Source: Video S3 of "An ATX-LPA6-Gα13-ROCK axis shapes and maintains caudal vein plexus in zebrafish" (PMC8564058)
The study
The authors use zebrafish mutants and inhibitors to test what autotaxin (ATX), an enzyme that makes the lipid LPA, and LPA signalling do in blood vessels of the embryonic tail, mainly the caudal vein plexus (CVP).

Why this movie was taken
It is the wild-type (atxb+/+) reference, lateral view, for comparison with ATXb knockout embryos. The embryo is Tg(fli1:EGFP): EGFP, shown in grey, marks endothelial cells. Live confocal imaging in agarose with anaesthetic; single panel. From dorsal (top) to ventral, the paper names the dorsal longitudinal anastomotic vessel, intersegmental vessels, caudal aorta, and caudal vein or CVP. "Columns" are endothelial cell-free areas within the CVP. Stated timing: from 25 hours post fertilization (hpf), every 20 min for 4 h; the file seems to hold more distinct frames than this gives, so the time per frame is unsure. No clock or scale bar.

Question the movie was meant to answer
How do the shape and arrangement of the tail vessels, especially the ventral venous part, change over these hours in a wild-type embryo?

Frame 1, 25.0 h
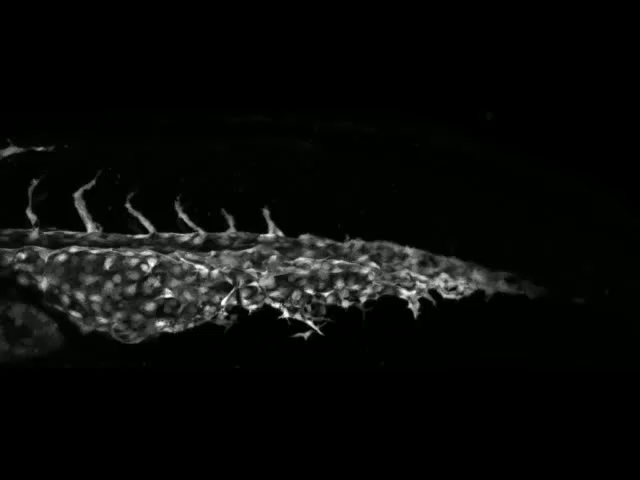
The zebrafish tail is building its first circulatory loop: the caudal aorta carries blood tailward and the caudal vein returns it. From the aorta's dorsal side, endothelial cells climb between the somites as intersegmental vessels, then join into the dorsal longitudinal anastomotic vessel. Ventrally, the vein normally sprouts, guided largely by BMP in other studies, and its sprouts fuse into the caudal vein plexus, which later houses blood stem cells. Autotaxin makes LPA, which the authors link through LPA6, Gα13 and ROCK to plexus shape, probably by tuning endothelial contractility and adhesion. This wild-type embryo shows the normal course.

At 25 h the tail is still maturing from front to back. Intersegmental sprouts are long anteriorly and short posteriorly, and only the most anterior dorsal vessel has begun to form. The aorta already has two distinct walls anteriorly but merges into a crowded endothelial cord near the tail tip. The anterior venous part is a broad, smooth-edged sac studded with rounded EGFP-bright bodies, probably endothelial nuclei and cell bodies, perhaps with some fli1-positive blood cells. Farther back, spiky cells reach ventrally, so plexus sprouting is under way. Clear, enclosed columns are not yet evident; dim patches between the cell bodies may still be thin endothelium.

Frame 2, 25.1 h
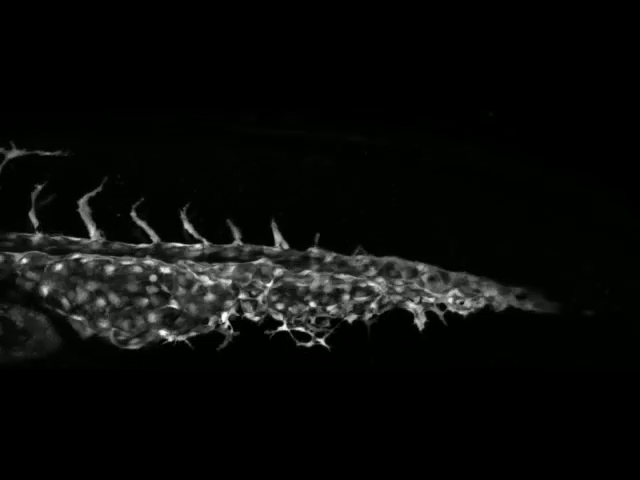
Venous endothelial cells are turning separate ventral sprouts into a network. In the mid-tail plexus, the spiky cells that reached down singly are now joined by thin bridges around small dark gaps. Just behind the broad anterior sac, more strands cross one another, and the sac's lower posterior edge has put out new spikes. Farther back, a notch beside a short sprout has closed into a small hole. These gaps are the first good candidates for columns, made by sprouts meeting around unvascularized tissue; filopodial contact probably comes before stable junctions and lumens, which cannot be judged here.

Dorsally, the front-to-back wave advances: a short new intersegmental sprout stands behind the previous last one, with a small triangular outgrowth behind that, and the most anterior dorsal vessel extends tailward. Dark spaces are clearer within the posterior aortic cord, perhaps early lumen, though focus could contribute. This much remodelling suggests the frame interval may exceed the labelled few minutes.

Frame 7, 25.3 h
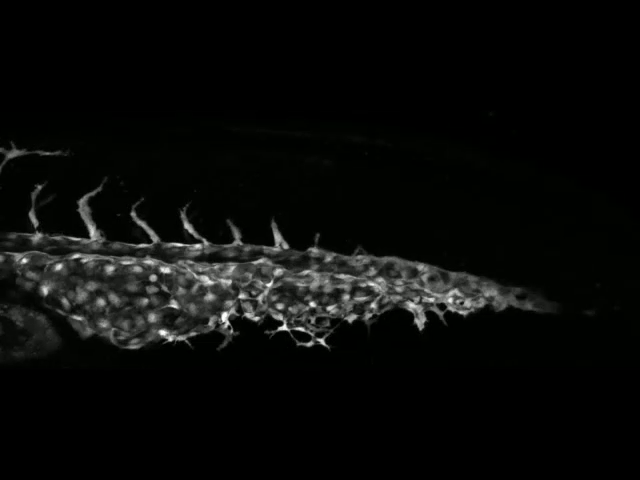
The vessels show no resolvable change over this interval: every intersegmental sprout ends at the same tip, the ventral bridges enclose the same small gaps, and even the fine spikes on the plexus margin and the rounded EGFP-bright bodies in the venous sac keep their places. Such stillness is unlikely to be a real pause. Endothelial filopodia in living zebrafish usually extend and retract within minutes, and the plexus was remodelling visibly just before. More probably one acquired time point is being held over several file frames, which fits the stated 20 min sampling and the earlier suspicion that the labels understate the time between real changes. So the sprouts cannot be called stalled, nor the new candidate columns stable, until the next distinct image.

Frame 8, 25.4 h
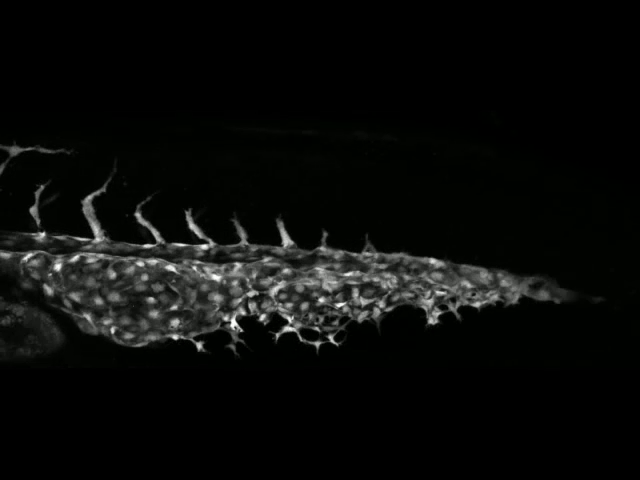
Venous endothelial cells are now joining sprouts side by side, and this adds gaps to the plexus. Toward the tail tip, the blunt sprout and its thinner neighbour, separate before, are linked by a bridge that encloses a new dark gap, while the older hole at the thin sprout's base has narrowed. In mid-plexus, a second loop has closed behind the first large gap, which itself persists through this new image and so is a stronger candidate column. Spikes beneath the sac's posterior edge have grown and branched, but the spaces between them are still open. Probably tip-cell filopodia touch, adhere and thicken into the bridges; lumens cannot be judged.

Dorsally, the triangular outgrowth has become a short intersegmental sprout, and the second long vessel has climbed farther. The sprouts' bases shift tailward, more so posteriorly, and the endothelial tip shifts most, so the tail is probably elongating and straightening and carrying its vessels along. The dark spaces in the posterior aortic cord have largely filled with EGFP signal, which weakens my early-lumen reading.

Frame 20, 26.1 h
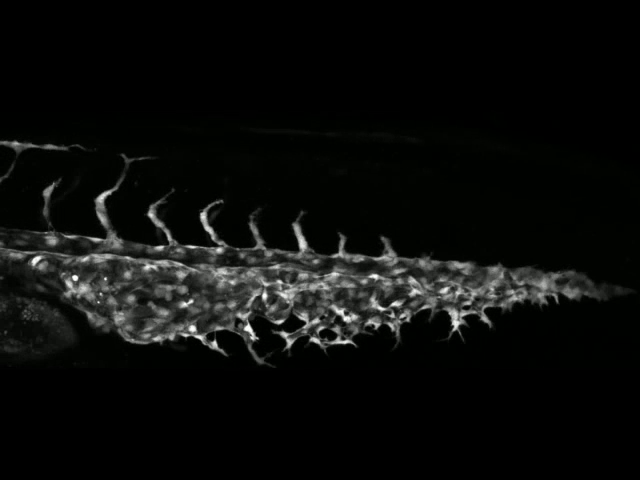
Venous endothelial cells keep sprouting ventrally, and most of their first connections hold. Nearer the tail tip, the bridge between the blunt sprout and its neighbour persists through new images while the gap above it shrinks; both sprouts now extend fresh filopodia below the bridge. The first mid-plexus gap also stays enclosed, but the loop behind it has opened, leaving its strand trailing free. Plexus building here looks like trial contact, with some links kept and others lost. Beneath the sac's posterior edge, two strands lengthen ventrally, and a fine process encloses a small hole at the base of the nearer one. Spikes now line the ventral margin almost to the tip.

Dorsally, the second long intersegmental vessel has reached the dorsal level and split into a T, its tailward arm then lengthening. It has not clearly met the dorsal vessel advancing behind it. The posterior sprouts lengthen, and spacing between their bases continues to suggest tail elongation.

The aorta's dark channel is better defined in mid-tail, consistent with lumen formation. New bright specks in the anterior sac could be dying-cell fragments or rounded blood cells.

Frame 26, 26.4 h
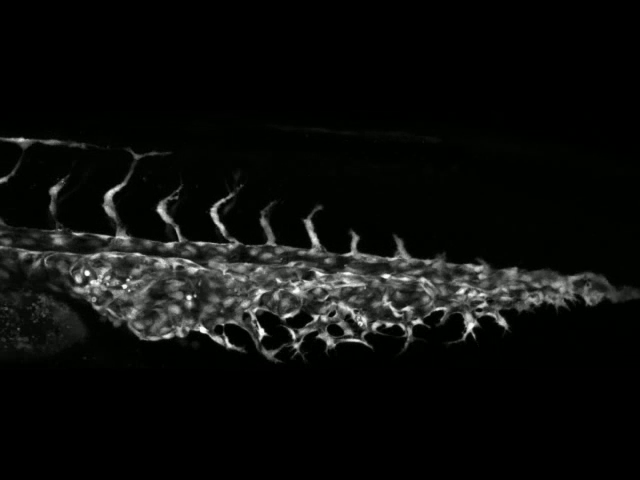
Venous endothelial cells are converting the ragged mid-tail sprouts into a more definite mesh. The long strand descending behind the sac now meets the next sprout, enclosing a gap that was open ventrally and is about three times the area of any other column. Farther forward, the sac edge's own trailing strand points toward that descending strand but does not reach it. Behind, several gaps are larger and rounder, with smooth bright rims, which strengthens them as columns. Probably filopodial contacts are becoming adhesive junctions and tension is rounding the borders; this movie cannot test whether LPA signalling drives that. Nearer the tail tip, sprouts arch toward one another but remain mostly open ventrally, so the plexus also seems to mature from front to back.

Dorsally, the T's forward arm now appears joined to the anterior dorsal vessel, passing over the shorter first vessel, so anastomosis has skipped a segment that lags. The T's tailward arm lengthens slightly. The fourth sprout fans out fine filopodia at its tip.

More bright round specks, some ring-like, now cluster in the anterior sac. Dying-cell fragments, macrophages that ate them, or blood cells could explain them.

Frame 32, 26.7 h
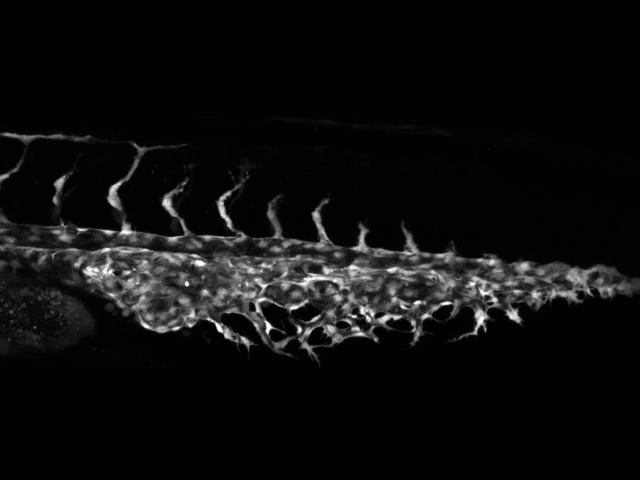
Venous endothelial cells are linking sprout tips along the ventral edge, so the mid-tail plexus now has a more continuous lower border. The large gap enclosed behind the long descending strand stays closed through this new image, and strands from its walls begin to partition it. The gap behind it, open ventrally before, is now enclosed too, and smaller holes have appeared nearby, either new columns or larger gaps being subdivided. The first arch nearer the tail tip also looks closed, while sprouts behind it stay free and spiky. The sac edge's trailing strand has thickened but still ends in spikes short of the descending strand, so the space between them remains open.

In the anterior sac, scattered specks are fewer and the ring-like body is gone, leaving a bright cluster at the front; debris clearance or blood-cell movement could explain this.

Dorsally, the T's tailward arm reaches farther, still short of the next sprout. The vessel's base has narrowed, perhaps as its endothelial cells move up or rearrange. Posterior intersegmental sprouts lengthen, and a new outgrowth follows the last, continuing the front-to-back wave.

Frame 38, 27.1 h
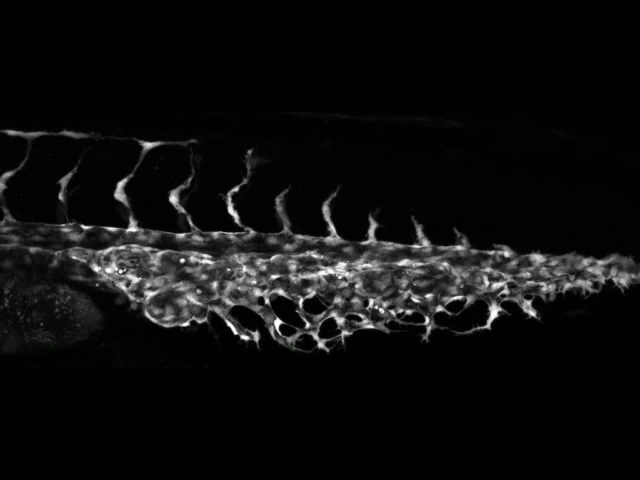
Venous endothelial cells are closing the plexus by reaching sideways from one sprout to the next. Nearer the tail tip, the long forward-pointing process of a free sprout now meets a thin process from the sprout ahead, enclosing a wide new gap below the arch. Filopodial contact probably came first; whether junctions hold is still unknown. In mid-plexus, several gaps are rounder with smooth rims, and the long ventral spikes have shortened into a more continuous lower border. This suggests that cells which find partners retract spare protrusions and tension rounds the columns, though LPA signalling is not tested here.

Dorsally, the T's tailward arm appears to reach the thin top of the next intersegmental sprout, probably another anastomosis beginning. The sprout behind has climbed higher, the latest outgrowth is now a short sprout, and another small one follows it.

Ring-like bodies are again visible in the anterior sac, so their earlier disappearance need not mean clearance; movement or focus would also explain it.

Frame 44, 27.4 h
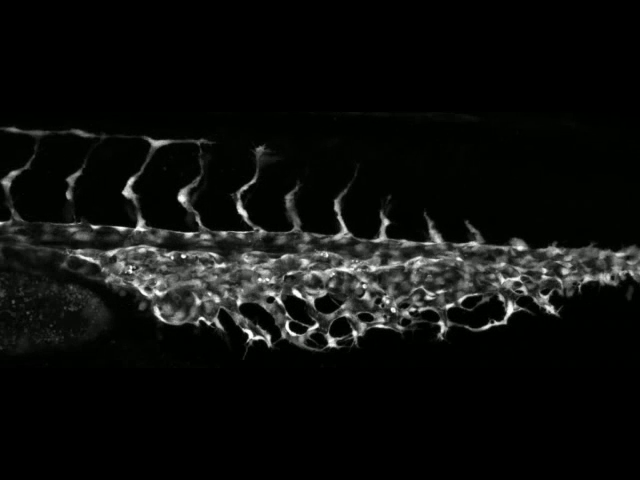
Venous endothelial cells are consolidating recent contacts. Nearer the tail tip, the thin link beneath the arch has become a thicker, continuous lower border around a larger gap, now the largest column in the plexus, so that connection has held through a new image and looks more like a vessel segment than a trial contact. Just behind the sac, a fine process at last closes the long gap between the trailing and descending strands. Farther back, short sprouts have formed several small loops. Mid-plexus columns persist with smooth rims, consistent with stabilizing junctions and tension. Retraction of spare protrusions is only partial: the strand behind the sac has sent out a long ventral filopodium.

Dorsally, counting from the first vessel rooted in view at 25 h, the fourth sprout has reached the dorsal level and fans filopodia there, probably seeking neighbours. The sixth has extended a thin tip beyond the shorter fifth, again showing that the front-to-back wave is not strictly ordered. The arm of the second vessel's T reaches slightly past the third sprout, supporting contact.

Bright specks persist in the mid-tail venous region, where a few were already present in the preceding images. Moving blood cells or dying-cell fragments remain possible; flow cannot be judged.

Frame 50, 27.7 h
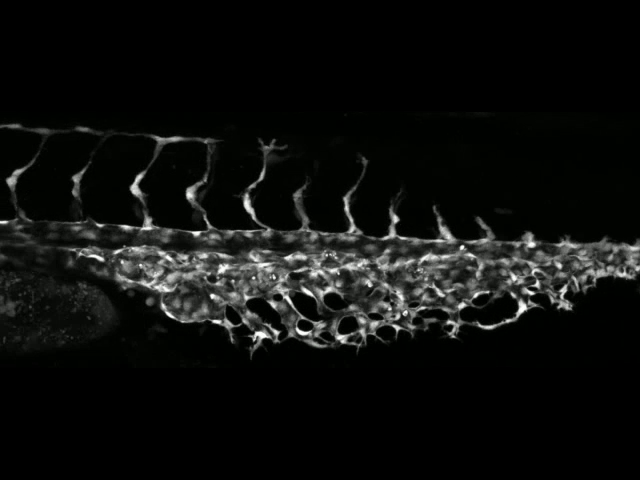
Venous endothelial cells are closing the gaps just behind the anterior sac. The space beside the sac's trailing strand, open ventrally before, is now a small hole with a lower border, and the long gap next to it is better sealed below. The strand keeps its long ventral process, now broader at its base, so closing a gap does not require every protrusion to retract. The mid-plexus columns keep smooth, rounded rims, and a new one has closed along the ventral edge behind them. Nearer the tail tip, the lower border of the wide gap has held through another image, which supports a stable connection, and the short sprouts behind it have rearranged into curled loops.

Dorsally, the fourth sprout's fan of filopodia has resolved into a few short arms pointing forward, up and tailward, none clearly touching a neighbour. This resembles what the second vessel did on reaching the dorsal level. The sixth sprout has climbed farther and bears a small tuft, while the fifth still lags. The rounded outgrowth behind the ninth sprout has become spiky, probably the start of tip-cell probing.

Bright specks have redistributed, with one now near the posterior aorta; their identity remains unclear.

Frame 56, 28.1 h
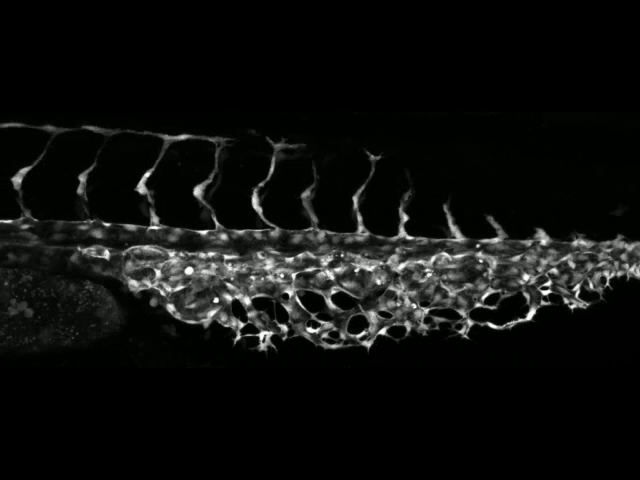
Venous endothelial cells are still both closing and subdividing gaps. Nearer the tail tip, the open bay behind the wide column's rear wall has become small holes with a lower border, and the thin tailward process that jutted into it is gone, consistent with retraction or incorporation after contact. That rear wall now looks broader, with bright edges and a dim middle, perhaps a flattened cell or an early lumen. The wide column itself persists. Just behind the sac, fine strands now cross a large gap, so columns can probably be divided as well as rounded. Fewer long ventral spikes remain there.

Dorsally, the third vessel's tailward arm and the fourth's lengthen, but no continuous link joins the two vessels. The sixth has opened into a small fork, repeating the T-forming sequence, while the fifth and seventh extend thin tips.

In the anterior sac, cell borders now outline oval spaces, and a large bright round body has appeared, perhaps a blood cell or a dying cell.

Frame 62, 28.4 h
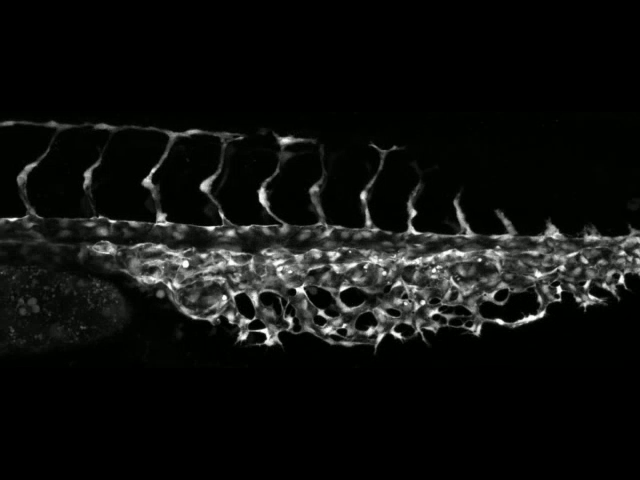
Venous endothelial cells are still subdividing the plexus behind the sac. The gap crossed by one main strand now has several, which split it into smaller spaces, so columns here are probably being divided by cells bridging across them. Not every partition lasts: farther back, a small gap that held fine septa and a bright crescent is now clear, and a thin strand beside a larger column has gone. The largest columns persist with smooth rims, one rounder than before, consistent with stable junctions under tension. The wide column near the tail tip also holds.

Dorsally, the lagging fifth vessel has climbed to the dorsal level, and its tip meets or nearly meets the fourth's tailward arm, probably starting another anastomosis. The third and fourth still lack a clear link. The sixth's fork has spread into a T, and the seventh now branches finely.

In the anterior sac, the oval spaces have flattened into crowded, streaky borders, so they were not stable compartments; cell rearrangement or focus could explain this.

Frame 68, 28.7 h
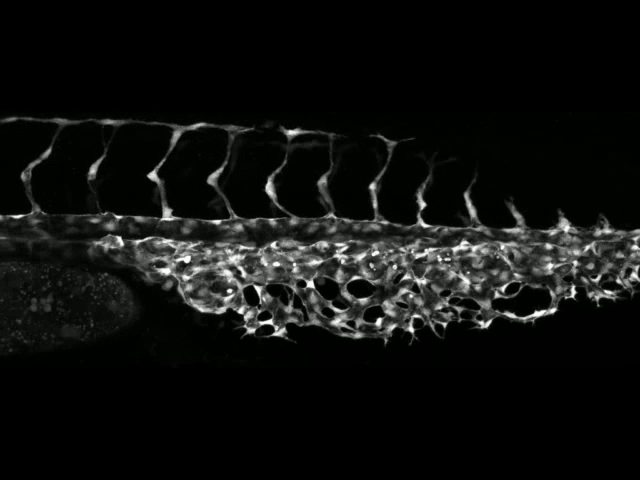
Venous endothelial cells are keeping some partitions and losing others. Behind the sac, the strands crossing the large gap persist, which supports real subdivision, yet two small round holes beside them have given way to one long slit, probably because the cells between them thinned or withdrew. Just below, a bay that was only partly bordered is now a closed oval, so column number changes in both directions. In other work on this plexus, meshes also split and merge, often reversibly (PMC10706262). The largest columns and the wide one near the tail tip hold their smooth rims, as expected if their junctions have stabilized.

Dorsally, the fifth vessel and the fourth's tailward arm now form a more continuous line, strengthening that anastomosis. The gap between the third and fourth has narrowed but stays unbridged. The sixth's tailward arm lengthens, the seventh's fine branches spread, and the eighth extends a thin tip.

More paired or elongated bright specks lie along the venous region; blood cells or dying-cell fragments both remain possible.

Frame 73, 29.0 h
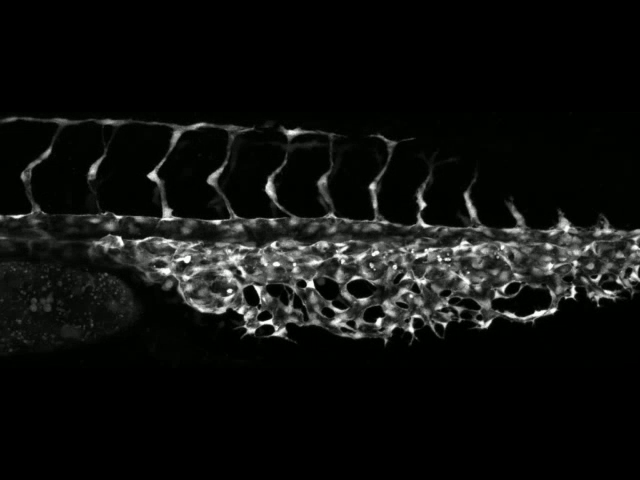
The vessels show no resolvable change here: the seventh sprout's faint branches, the eighth's thin tip, every plexus column and even the small bright specks along the venous region keep their places. Living filopodia and drifting blood cells would hardly all stay still, so this is the last acquired image held to the end of the stated 4 h. The movie contains 13 distinct images, just what sampling every 20 min for 4 h gives. This stillness says nothing about whether remodelling has slowed, and the newest contacts and partitions gain no support from it.

The end state still answers the question for this wild-type embryo. The ventral sprouts of 25 h have become a mesh with about thirty enclosed columns. The single largest is the wide one nearer the tail tip, more than twice the area of the next, while mid-plexus holds most of the other large ones; the ventral margin remains spiky. Dorsally, anterior segments are joined, but the third–fourth gap stays open and the posterior sprouts are still short, so the front-to-back wave is unfinished.

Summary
Endothelial cells build the tail circulation broadly from front to back. Sprouts from the aorta form intersegmental vessels and the dorsal vessel, while ventral sprouts from the vein fuse into a plexus. The movie holds 13 distinct images, which fits one every 20 min for 4 h, so label times can run up to about 20 min early.

At 25.0 h the venous part is a broad anterior sac with separate spiky sprouts behind it. By 25.4 h neighbouring sprouts enclose small gaps; most persist at 26.1 h, though one mid-plexus loop reopens, so some early contacts are tentative. Between 26.4 and 27.4 h, sprouts link along the ventral edge, and columns become larger and smooth-rimmed. From 27.7 to 28.7 h, cells bridge some gaps and lose other partitions, while the largest columns persist.

Dorsally, counting from the first vessel rooted in view at 25 h, the second forms a T by 26.1 h, the fourth opens into short arms by 27.7 h and the sixth forms a T by 28.4 h; the lagging first and fifth show that the order is not strict. In other work, BMP drives venous sprouting (PMC7518251); ATX–LPA6–Gα13–ROCK signalling is proposed to shape the result, probably through contractility and adhesion.

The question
The wild-type venous part changes from a sac with ventral sprouts (25.0 h) into a mesh of about thirty enclosed columns (28.7–29.0 h). Total column area rises at least fourfold, mostly between 26.1 and 27.4 h; the largest column lies nearer the tail tip and most other large ones in mid-plexus. Sprout linking (25.4, 26.4, 27.1 h), loss of some links (26.1, 28.4 h) and bridging across gaps (28.1–28.7 h) all contribute. Dorsally, sprouts lengthen, form Ts and join, unfinished at 29.0 h.

The movie answers clearly for the change in arrangement and, at 20 min resolution, for its pace, but only partly for lumens or flow. One wild-type embryo cannot show what ATXb or LPA does. In a companion lateral movie, probably the knockout by file order, the sac stays broad and columns are mostly confined to a ventral fringe and the tail end; one embryo each is only suggestive.

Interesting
1. The anterior venous sac shrinks as the mesh grows behind it (25.0, 27.1, 29.0 h): tissue depth below the second vessel, aorta included, falls by about a quarter, and the sac's smooth lower border, which reached the fifth vessel, ends near the third. Its cells might move into the plexus, or its lumen might narrow or be perforated by columns. I am fairly sure of the shrinkage, unsure of the cause. Photoconverting sac endothelium and tracking nuclei, with a lumen dye, would separate these.

2. Some small partitions come and go while large, smooth-rimmed columns last. Junction strength or tension may decide which contacts survive; moderately likely, though projection overlap could mimic losses. In other work, meshes in this plexus split and merge reversibly (PMC10706262). Imaging VE-cadherin and myosin reporters in 3D every minute or two, with brief ROCK inhibition, would test this.

3. Bright round specks, some ring-like, increase in the venous region from about 26 h, roughly doubling by the end. They could be dying-cell fragments, macrophages containing them, or fli1-positive blood cells, perhaps linked to remodelling. They also increase in the companion embryo whose sac stays broad, so they need not come from normal remodelling. Apoptosis, macrophage and blood-cell reporters would identify them, and less-illuminated siblings would control for phototoxicity.

